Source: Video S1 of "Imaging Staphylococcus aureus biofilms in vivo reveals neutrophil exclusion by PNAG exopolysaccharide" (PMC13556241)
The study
The authors place an agar bead loaded with S. aureus under the flank skin of mice, as a foreign-body biofilm infection, and image bacteria and immune cells in the living, anaesthetised animal. They test what the biofilm exopolysaccharide PNAG does.

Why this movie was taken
It compares neutrophil behaviour 24 h after infection with strain MW2 wild type, ΔicaADBC (lacks the PNAG synthesis operon) or Δrbf (lacks a positive regulator of that operon). Catchup IVM-red reporter mice; multiphoton 3D time-lapse. Magenta: neutrophils (tdTomato). Yellow: GFP-expressing bacteria. Grey: collagen (second-harmonic signal). Grey spheres and overlaid lines are neutrophil spots and tracks from Imaris; line colour follows the printed time bar. After a title card, clips are labelled by strain (the last is "rbf"); they appear to run one after another, but the order of the others is unsure. Methods give 50 µm z-stacks, one every 30 s, tracked over 10 min; the final clock reads 0:09:00. Scale bar 50 µm.

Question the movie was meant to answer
How do neutrophils move at the infection site, and does this differ between the three bacterial strains?

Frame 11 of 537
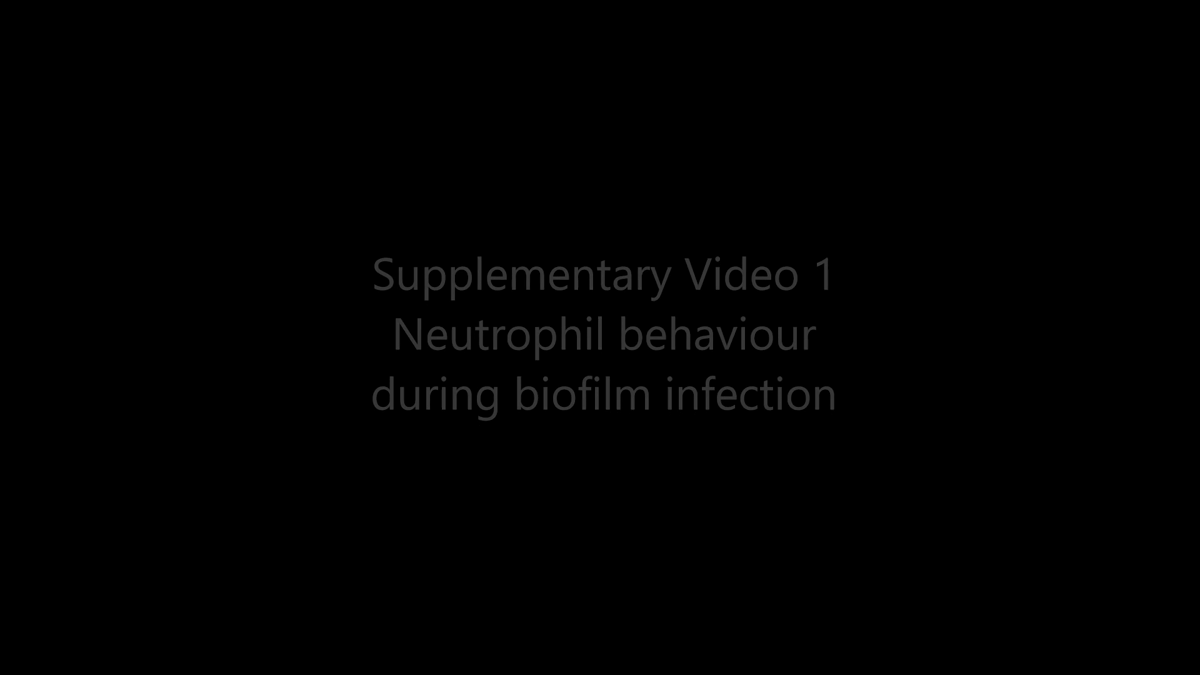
The system is mouse flank skin one day after a bead loaded with *S. aureus* MW2 was placed beneath it, so that bacteria on a foreign body meet neutrophils recruited from the blood. In other infections, neutrophils leave venules and crawl through the collagen mesh by actin-driven amoeboid movement, following formyl peptides, complement C5a, chemokines and the LTB4 they release themselves. They often slow or cluster once they reach their target, where they phagocytose, degranulate or release NETs.

The bacteria can surround themselves with PNAG, a partly deacetylated, positively charged polysaccharide made by the IcaADBC proteins. Rbf promotes expression of that operon, so ΔicaADBC cannot make PNAG, while Δrbf should make less. From other work, PNAG binds cells together and hinders phagocytosis; whether it also alters neutrophil movement in living tissue is the question here. tdTomato marks the neutrophils, GFP the bacteria, and second-harmonic signal the collagen; tracks will show whether cells travel, wander or stay put over about ten minutes.

This frame is only the title card, with no tissue visible, so it says nothing yet about neutrophil number, position or motility. By design, the infection is already 24 h old when imaging starts, so the clips will sample an established response and miss the first arrival of neutrophils.

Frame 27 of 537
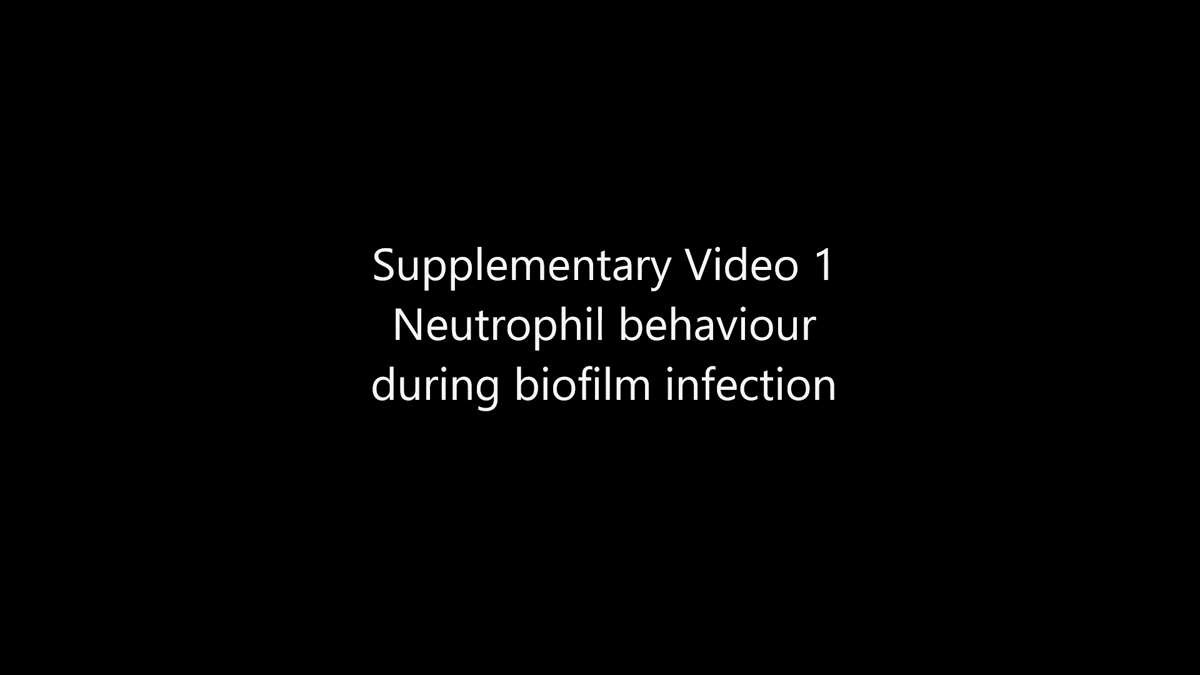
The infected skin is still out of view: only the title card is present, so neither neutrophils, bacteria nor collagen can be assessed, and nothing here supports or weakens the earlier account.

When the clips begin, track shape will be more informative than speed alone. A neutrophil following a gradient toward the bacteria should leave a long, fairly straight path, one searching locally a convoluted path, and one engaged with bacteria or held in a cluster a short, knotted path. Stacks taken every 30 s are close enough to follow cells that, in other inflamed tissues, crawl at roughly 5 to 15 µm per minute. Short tracks will be ambiguous, though, because an arrested neutrophil could be phagocytosing, swarming, physically hindered by matrix, or dying, for instance from the leukocidins that MW2, a community-associated MRSA strain, is known to secrete.

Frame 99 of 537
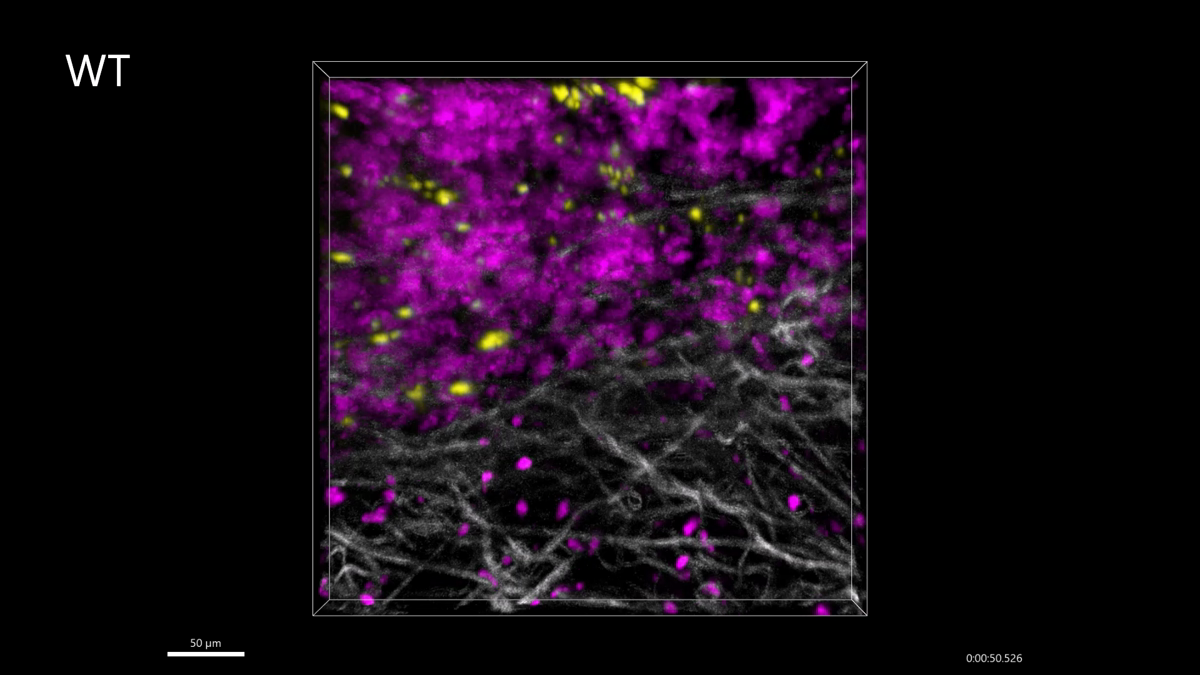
By 24 h, neutrophils responding to wild-type MW2 have built a dense infiltrate around the bacteria. In this first view of tissue, tdTomato-positive cells merge into a mass some 200 µm deep, while the neighbouring collagen mesh holds only scattered, mostly rounded or slightly elongated neutrophils. This steep difference fits recruitment and retention by bacterial products and neutrophil-derived LTB4 and chemokines, although the scattered cells could be arriving, patrolling or leaving.

GFP-positive bacteria lie almost entirely within the infiltrate, as foci from a few micrometres to about 25 µm across; the largest are massed in a patch roughly 70 µm wide at the side of the infiltrate farthest from the collagen, perhaps nearest the bead. Single cocci are about 1 µm, so these are probably aggregates, or bacteria packed inside phagocytes; overlap in a 50 µm stack cannot distinguish them. Neutrophils have therefore reached the bacteria without eliminating GFP signal.

Collagen is sparse within the infiltrate, perhaps because the implant pocket displaced it or neutrophil proteases degraded it. Without tracks yet, motility remains unknown.

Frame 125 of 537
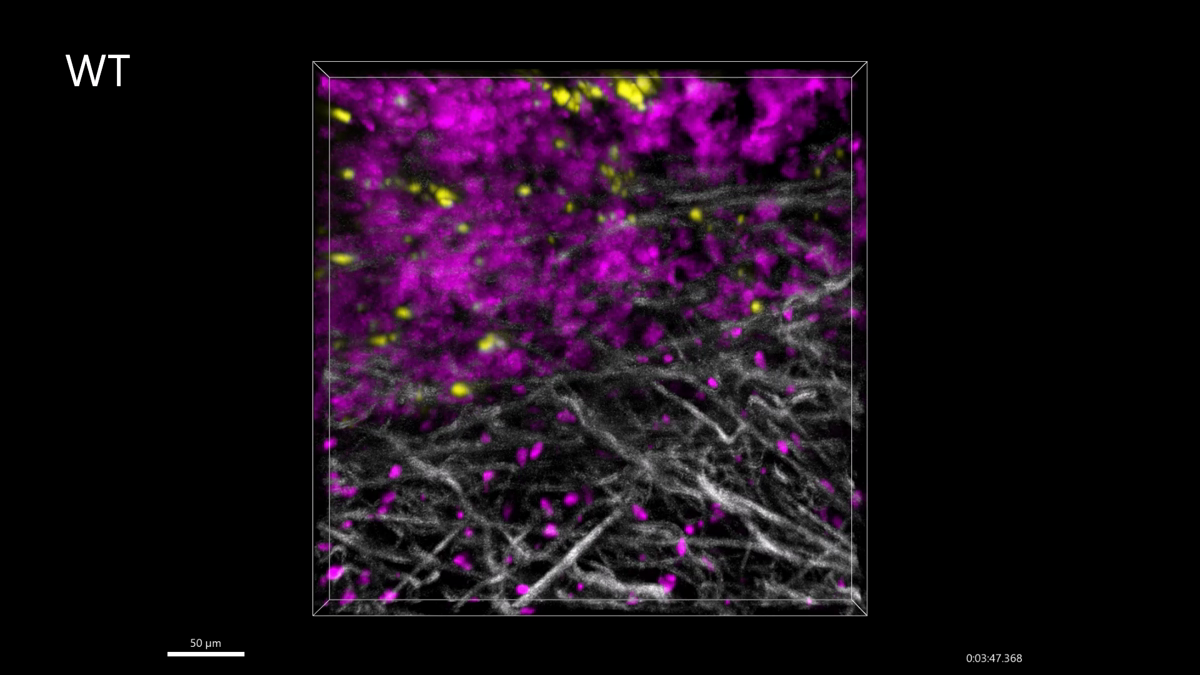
Neutrophils in the collagen are migrating, with a partial bias toward the bacteria, while the infiltrate around wild-type MW2 largely holds its place. Over about three minutes, individual cells in the mesh change position between successive stacks and alternate between rounded and elongated, as expected of actin-driven amoeboid crawling. One bright cell, followable throughout, advances about 12 µm toward the infiltrate, roughly 4 µm per minute, and becomes more elongated. Of the cells farther than about 90 µm from the infiltrate, roughly two-thirds gain ground toward it by more than 1 µm per minute and very few retreat, which suggests a chemoattractant gradient; nearer cells show less net progress.

Bacterial foci barely move, consistent with anchored aggregates or with bacteria inside arrested phagocytes. The packed neutrophils cannot be resolved, so cells could still be exchanging places inside a stable mass.

More neutrophils appear in the mesh and along the infiltrate's edge, but this is not secure evidence of recruitment: new thick collagen fibres appear too, probably because the imaged depth drifted, rather than because matrix formed within minutes.

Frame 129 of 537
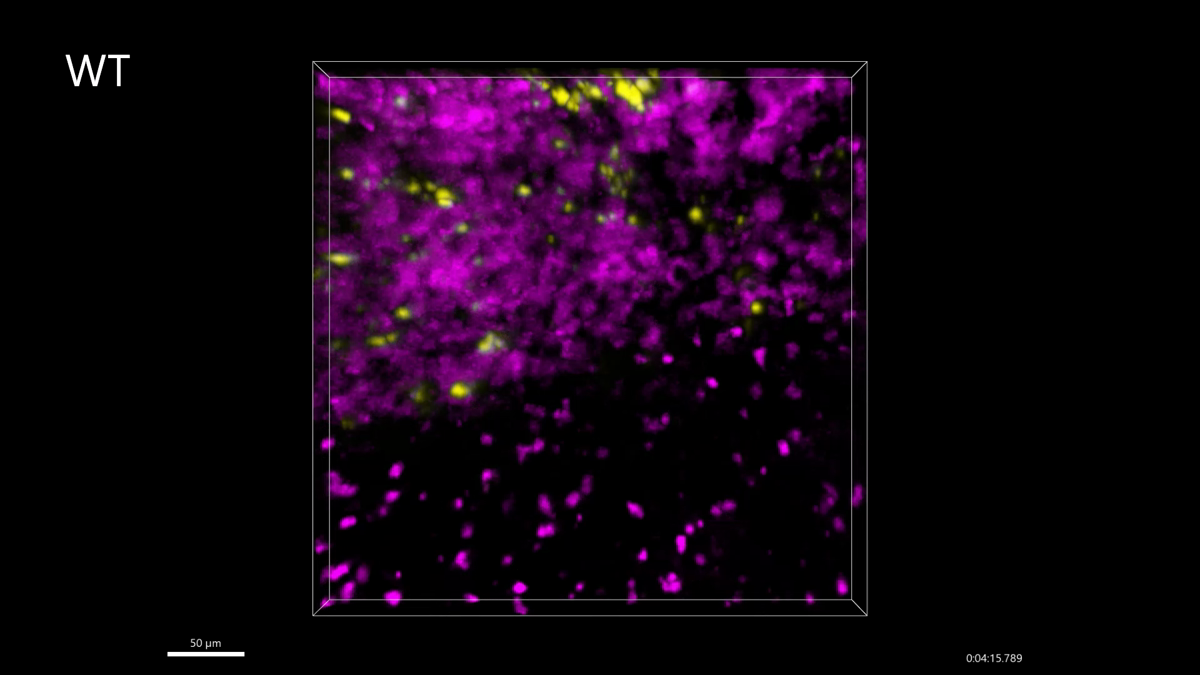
Neutrophils around wild-type MW2 continue mostly local movement over this single 28 s step. Many cells outside the infiltrate shift less than 2 µm. A few, including an elongated one, move about 3-4 µm, roughly 6-8 µm per minute if sustained, while one near the deep edge of the field changes from compact to lobed. A cell can thus remodel its actin cortex and extend protrusions without travelling, though overlapping neighbours could also create the lobes. No shared heading toward the bacteria appears, but one step is too short to exclude chemotaxis.

Bacterial foci stay in place, which makes tissue drift an unlikely source of these shifts and again fits anchored aggregates or arrested phagocytes. The collagen has not been degraded: its signal is simply no longer displayed. Without it, the infiltrate's margin proves graded in places, loosening from packed neutrophils into small groups and single cells, but whether these are joining or leaving remains open.

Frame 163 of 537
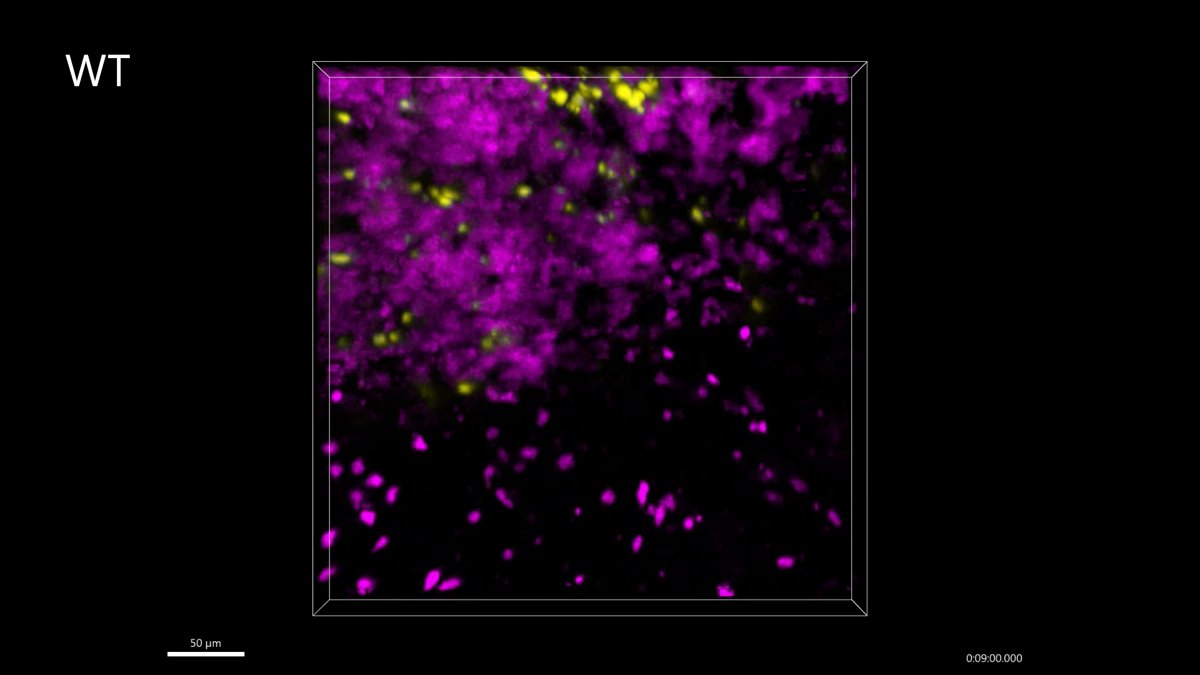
Neutrophils outside the wild-type infiltrate are actively migrating, so the "mostly local movement" I noted earlier reflected the short step. Over these 4.7 minutes, two cells that can be followed along the far side of the tissue crawl toward each other, about 28 and 45 µm (roughly 6 and 9 µm per minute), and end side by side. Another apparently approaches the infiltrate by about 40 µm and reaches its edge, while one neighbour stays nearly still after the first 1.5 minutes. The pair moving along the border are exceptions: about two-thirds of the distant cells make inward progress and only about one in ten moves away, so a chemotactic gradient toward the bacteria fits better than local search alone. Signals between neutrophils could explain the sideways cells.

The infiltrate remains packed and bacterial foci hold position, supporting anchorage or retention in arrested phagocytes. A neutrophil overlaps one marginal focus around 7.5 minutes, but contact is unproven. That focus later dims, as do others, while some elsewhere brighten; with the infiltrate's margin shifting too, a change in imaged depth is likelier than killing.

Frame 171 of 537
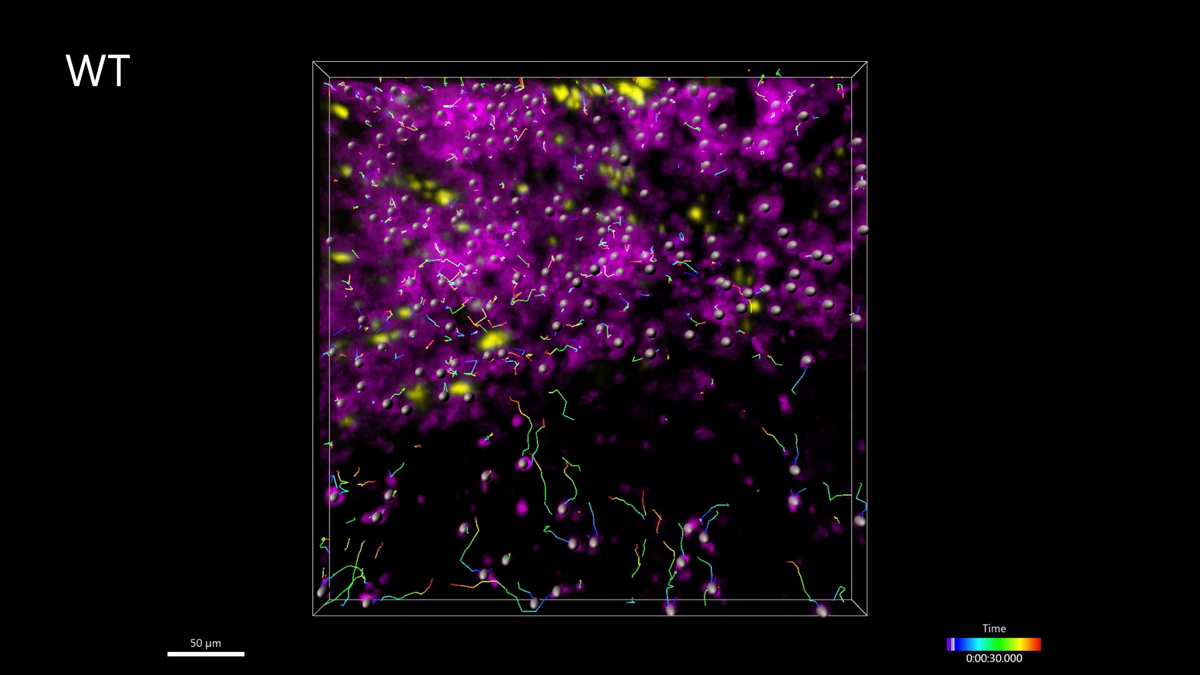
Neutrophils approaching wild-type MW2 crawl freely outside the infiltrate, while those within it make little headway. The clip has restarted with whole-recording tracks, so the new evidence is path shape. Outside, many cells leave fairly straight paths of about 20-60 µm; inside, most tracks are short and kinked, under roughly 15 µm.

Where early and late ends can be told apart, many outside paths end nearer the infiltrate, though some run sideways or away. A moderate chemotactic bias is therefore well supported, probably toward bacterial peptides, LTB4 or chemokines. Sideways drift is an unlikely cause, because infiltrate tracks share no such heading.

Short tracks inside could reflect engagement with bacteria, swarm-like arrest, crowding or death. Packed cells are also hard to follow, so broken tracks may exaggerate arrest. Whether PNAG contributes must await the mutants.

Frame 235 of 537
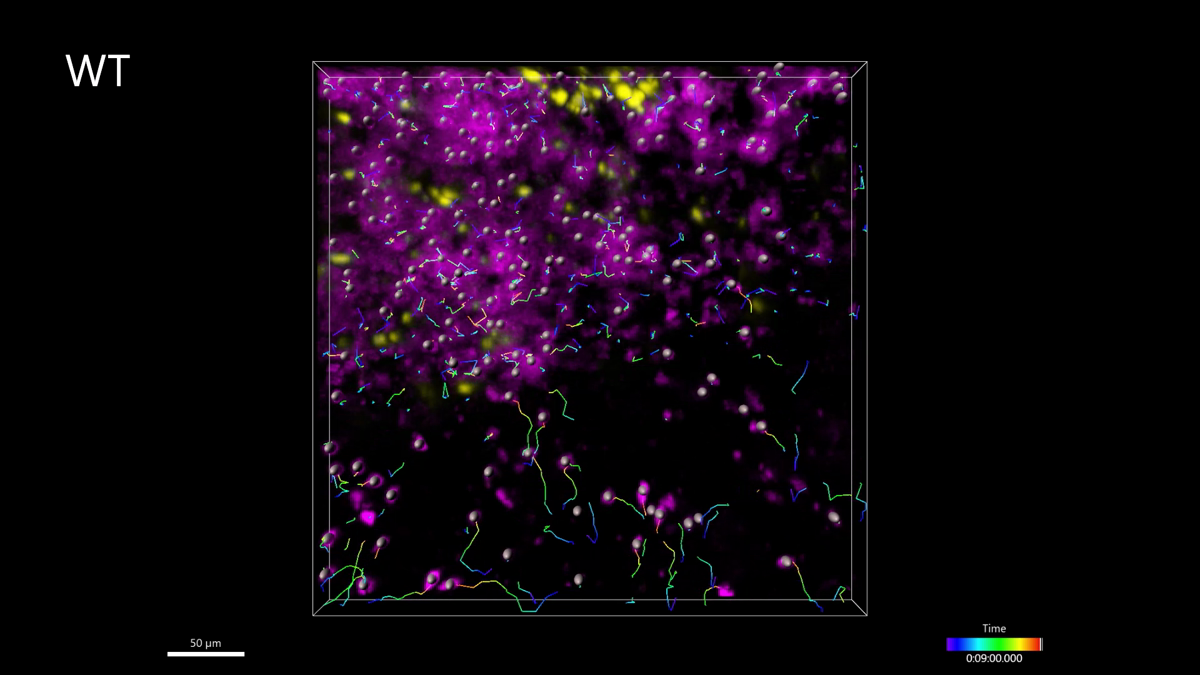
Neutrophils outside the wild-type infiltrate keep migrating toward it, and the full 8.5 minutes now supports the inward bias proposed earlier. Several single cells crawl inward about 40 µm (net speed near 5 µm per minute), and one reaches the infiltrate's edge around 7.5 minutes, then shows little further advance. Neighbours take nearly the same route, perhaps sharing a gap in the matrix or relaying LTB4. The bias is only partial: others move sideways, and a loose group gathers well short of the bacteria.

One flank of the infiltrate thins, mostly after 3 minutes. Its tracks are short and confined to early times, with no long outward paths, so mass departure is unlikely. Some bacterial foci dim there and elsewhere along the margin, which favours a shift in imaged depth, although cell death remains possible. Some of the short tracks I took as signs of arrest therefore reflect lost detection. Deeper inside, neutrophils still make little net progress, consistent with retention around persistent bacteria.

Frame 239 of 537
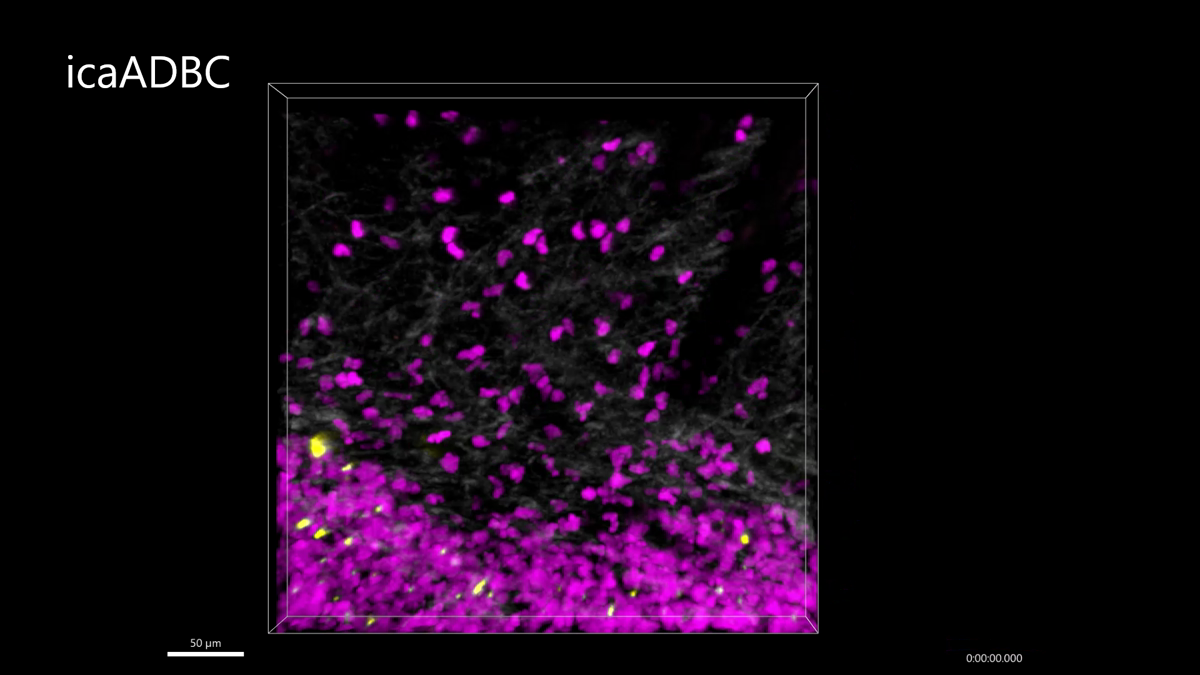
Neutrophils have also built a dense infiltrate around ΔicaADBC bacteria, so PNAG is not required to recruit them by 24 h. This clip's opening time point shows a packed band roughly 80-130 µm deep, bordered by collagen holding many separate rounded, elongated or lobed cells. These become more crowded toward the band, as expected if formylated peptides, complement and neutrophil-derived LTB4 still attract them, but a single time point shows no headings.

GFP-positive bacteria again lie mostly among the packed neutrophils, but as small, scattered foci mostly a few micrometres across, the largest about 10-12 µm at the margin. The wild-type field held larger, confluent patches. Losing PNAG could weaken adhesion between bacteria or ease phagocytosis, giving smaller clusters; equally, this field may miss the main bacterial mass, and its sharper image would make foci look smaller. Whether neutrophils here move differently awaits later time points and tracks.

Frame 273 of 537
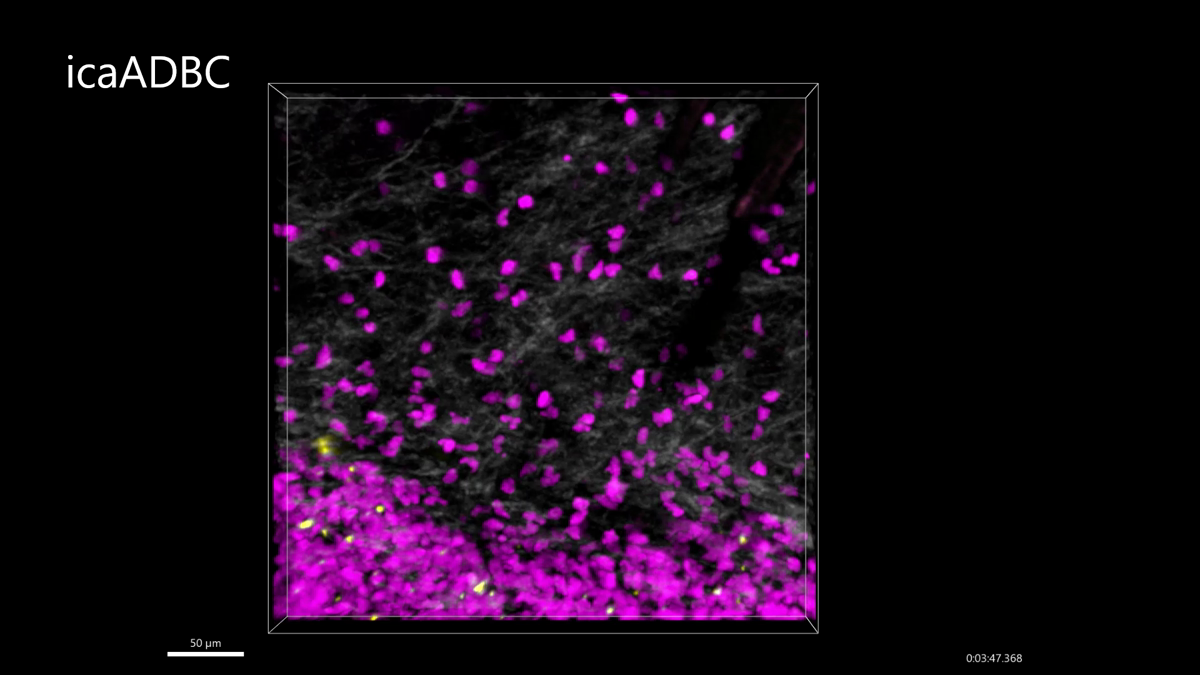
Neutrophils facing ΔicaADBC bacteria migrate through the collagen, so PNAG is not needed for interstitial crawling. Over 3.8 minutes, two touching cells separate while each advances about 17-19 µm (near 5 µm per minute), both partly toward the infiltrate. Another moves inward about 12 µm, a fourth goes mostly sideways by a similar distance, and some barely move. These sampled speeds overlap those near wild type, and the mixed headings suggest a modest chemotactic bias, but too few cells can be followed to compare strains.

The infiltrate stays packed, and a loose neutrophil group persists just outside it. Most bacterial foci hold position, again suggesting anchorage or retention in arrested phagocytes. The largest marginal focus shrinks after about 1.7 minutes and is faint and fragmented by 3.8 minutes. Phagocytic breakup or acid quenching of GFP is possible, but newly visible collagen and a tubular structure, perhaps a hair follicle or vessel, indicate depth drift, so killing is not established.

